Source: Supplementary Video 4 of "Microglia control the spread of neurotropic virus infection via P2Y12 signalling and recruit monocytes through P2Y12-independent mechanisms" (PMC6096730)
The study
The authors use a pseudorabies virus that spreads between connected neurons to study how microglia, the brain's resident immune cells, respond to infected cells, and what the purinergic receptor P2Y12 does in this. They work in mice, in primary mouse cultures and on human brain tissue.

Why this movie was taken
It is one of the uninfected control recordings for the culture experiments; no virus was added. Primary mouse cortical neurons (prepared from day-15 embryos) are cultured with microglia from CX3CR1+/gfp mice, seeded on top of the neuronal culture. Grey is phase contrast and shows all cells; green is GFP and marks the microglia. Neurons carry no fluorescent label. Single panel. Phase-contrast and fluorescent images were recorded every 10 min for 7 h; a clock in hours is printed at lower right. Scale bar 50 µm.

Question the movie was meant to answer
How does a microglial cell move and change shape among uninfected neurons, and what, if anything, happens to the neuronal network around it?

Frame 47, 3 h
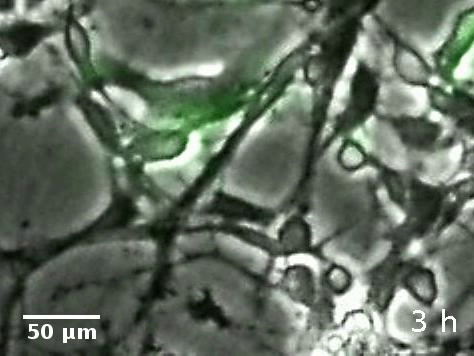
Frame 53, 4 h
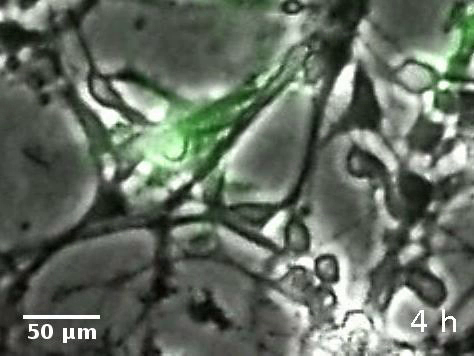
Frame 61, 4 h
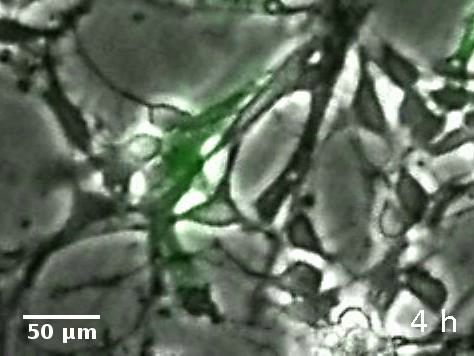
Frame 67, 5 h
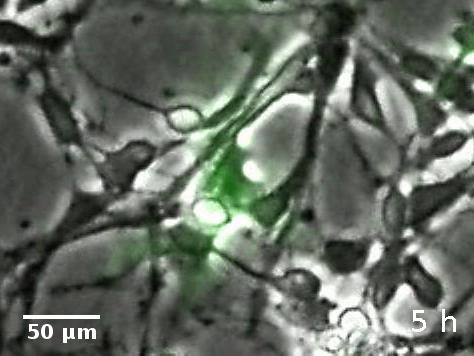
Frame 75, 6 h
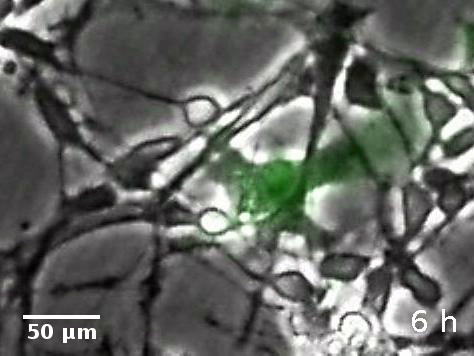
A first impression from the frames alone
A new strand ending in an unlabelled cell bridges the open area after the microglia contracts, and stays to the end. Before the microglia crosses, this area has no strand across its middle. While the microglial sheet, anchored on the left fascicle, contracts into the diagonal cable (about frames 45-57), an unlabelled cell leaves the left strand along the sheet's margin and ends beside the cable. A thin, initially curved strand trails behind it across ground the sheet has just vacated. The strand later straightens and is still there in frame 87. The notes describe only a cell sliding down a strand. The network may have gained a link because the microglia towed the cell or served as a temporary bridge. Independent migration with a trailing process is the main alternative.

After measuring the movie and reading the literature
Migrating cell leaves a strand after microglial contact
In one uninfected brain-cell culture, one unlabelled neuron-like cell moved about 95 µm beside a retreating microglial cell and left a thin strand across an open gap; the microglial arm did not visibly pull it, and whether the microglia helped at all cannot be tested in this movie.

What the finding needs most, a count of gap crossings with and without microglia, cannot be done: the paper has no microglia-free neuronal movie, and this is one cell in one movie (0 of 2 other movies repeat it).

What is seen is clear. A microglial cell spreads across an open patch among cultured cortical neurons and draws back towards a diagonal cable. An unlabelled oval cell leaves a node at the upper left, travels about 96 µm in 1.5 h along the microglial margin, and stops beside the cable. Behind it stays a thin process that bows, straightens and still spans the gap at the end. Kymographs show the microglial edge giving way at about frame 57 to one fine line lasting to frame 87, about 15 independent time points, since each image is stored twice. One correction: an unlabelled process from the same node reached about 80 µm into the patch in frames 1-15, before the microglia came.

Did the arm tow the cell? During contact (frames 45-53) the soma moves 49 µm and the arm tip 14, a difference of 35 µm (25-45 allowing for reading error). The soma overtakes the tip, and it does not follow when the microglia leaves. Towing by the arm is not supported.

The cell moves like a migrating young neuron: leading process first, then bursts, with a process trailing. Two of four comparison cells, with only background green around them, make steps of 22 and 20 µm, close to this cell's 21-25; the other two stay below 12. E15 cortical neurons in culture average 53 µm/h on fibres; this one averages about 64.

Some measurements go the other way. Over its best 20 min the cell covers 46 µm, more than all four comparison cells (the best covers 30), and this falls during contact and release. Soma and GFP mass point the same way in 5 of 15 steps, though not in the two largest. A second strand at the right, which first seemed a microglia-free case, had a faint forerunner and GFP nearby early on, so it is only weak support. A role as temporary guide is therefore neither shown nor excluded.

The paper uses this movie to say that microglia slip under the network without harm. Fig. 3, Supplementary Fig. 3 and the text and legends examined do not mention the migrating cell or the strand. Nearest known is fibre-guided migration of such neurons; left as new is one instance beside a retreating microglial cell. Mostly ordinary.

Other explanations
1. TOWING by the microglial arm (about 5%). FOR: the tip touches the cell in frames 45-53 and is free by frame 55. AGAINST, 1 of 1 contact: over frames 45-53 the soma moves 49 µm and the tip 14 (difference 35, 95% range 25-45 from ±4 px reading error); in frames 51-53, 21 against 3 (difference 17, range 7-25). The soma overtakes the tip. In frames 65-71, as the microglia leaves, the soma stays put. NOT in line with this: in frames 55-57 the tip moves 12.1 µm and the soma 8.5, in roughly the same direction, but they are no longer in contact.

2. Pulling through the LEADING process stuck to the sheet (about 5%). FOR: the process ends at the sheet in frames 49-53; soma and GFP centroid are well aligned in 5 of 15 steps (cosine >0.8: frames 45-47, 59-65). AGAINST: the two largest steps have cosine 0.01 and -0.22; step sizes do not correlate over all 15 steps (r=0.04). The centroid is a crude measure, so this is weak.

3. Sheet as a temporary BRIDGE or guide (about 15%). FOR: the cell follows the margin; the strand appears near where the arm was; the speed excess above; Video 3's joining neurites. AGAINST: protrusion into the same gap occurred before the microglia. Not excluded.

4. A PRE-EXISTING fibre peeled off the left fascicle (about 5% as the whole story). FOR: a thin line in frames 27-41; the take-off point slides in frames 57-71. AGAINST: the strand lengthens behind the soma in frames 51-57.

5. ARTEFACT (<2%): duplicated frames and drift cannot make a line that persists through about 15 time points.

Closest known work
NEAREST: PMC2440755 (opened by keyword): dissociated embryonic mouse cortical neurons migrate in steps along fibre fascicles, E15 mean 53 ± 5 µm/h, long leading and short trailing process. Same: preparation, shape, saltation, speed. Differs: induced lattice cultures, no microglia, new bridges not followed. Left as new: only that one such migration ran along a retreating microglial margin and left a lasting strand.
PMC7642122 (opened by keyword): interneuron nucleokinesis; same mode of movement, no microglia.
PMC9910579 (opened by keyword): microglia contact migrating neuroblasts in the early rostral migratory stream; depletion did not impair migratory capacity. In vivo; no towing or strand; argues against a general need for microglia.
PMC6783273 (opened by keyword): migration and fasciculation reshape cortical cultures; no microglia.
PMC4768090 (opened by keyword): label-free imaging of microglia among neurons; no towing or bridging in the passages read.
PMC13542502 (abstract only): neuroblast contact speeds oligodendrocyte progenitor migration; other cell types.
Ten searches gave no report of microglia towing a neuron or leaving a neurite bridge; they match title and abstract words only.

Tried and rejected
Soma against GFP-centroid step correlation: no coupling (r=0.04, n=15), weak because the centroid mixes arm, sheet and other GFP. Kymographs of the right-hand strand, meant to date a microglia-free bridge: inconclusive, too crowded; frames show a faint earlier line and GFP nearby early on, so I no longer count it as a clean control. Area free of projections beforehand: rejected by frames 1-15. Duplicated frames or drift as source: rejected. Video 5 gave no comparable crossing in the 16 frames viewed. Astrocyte movies not opened: no neuronal strands.

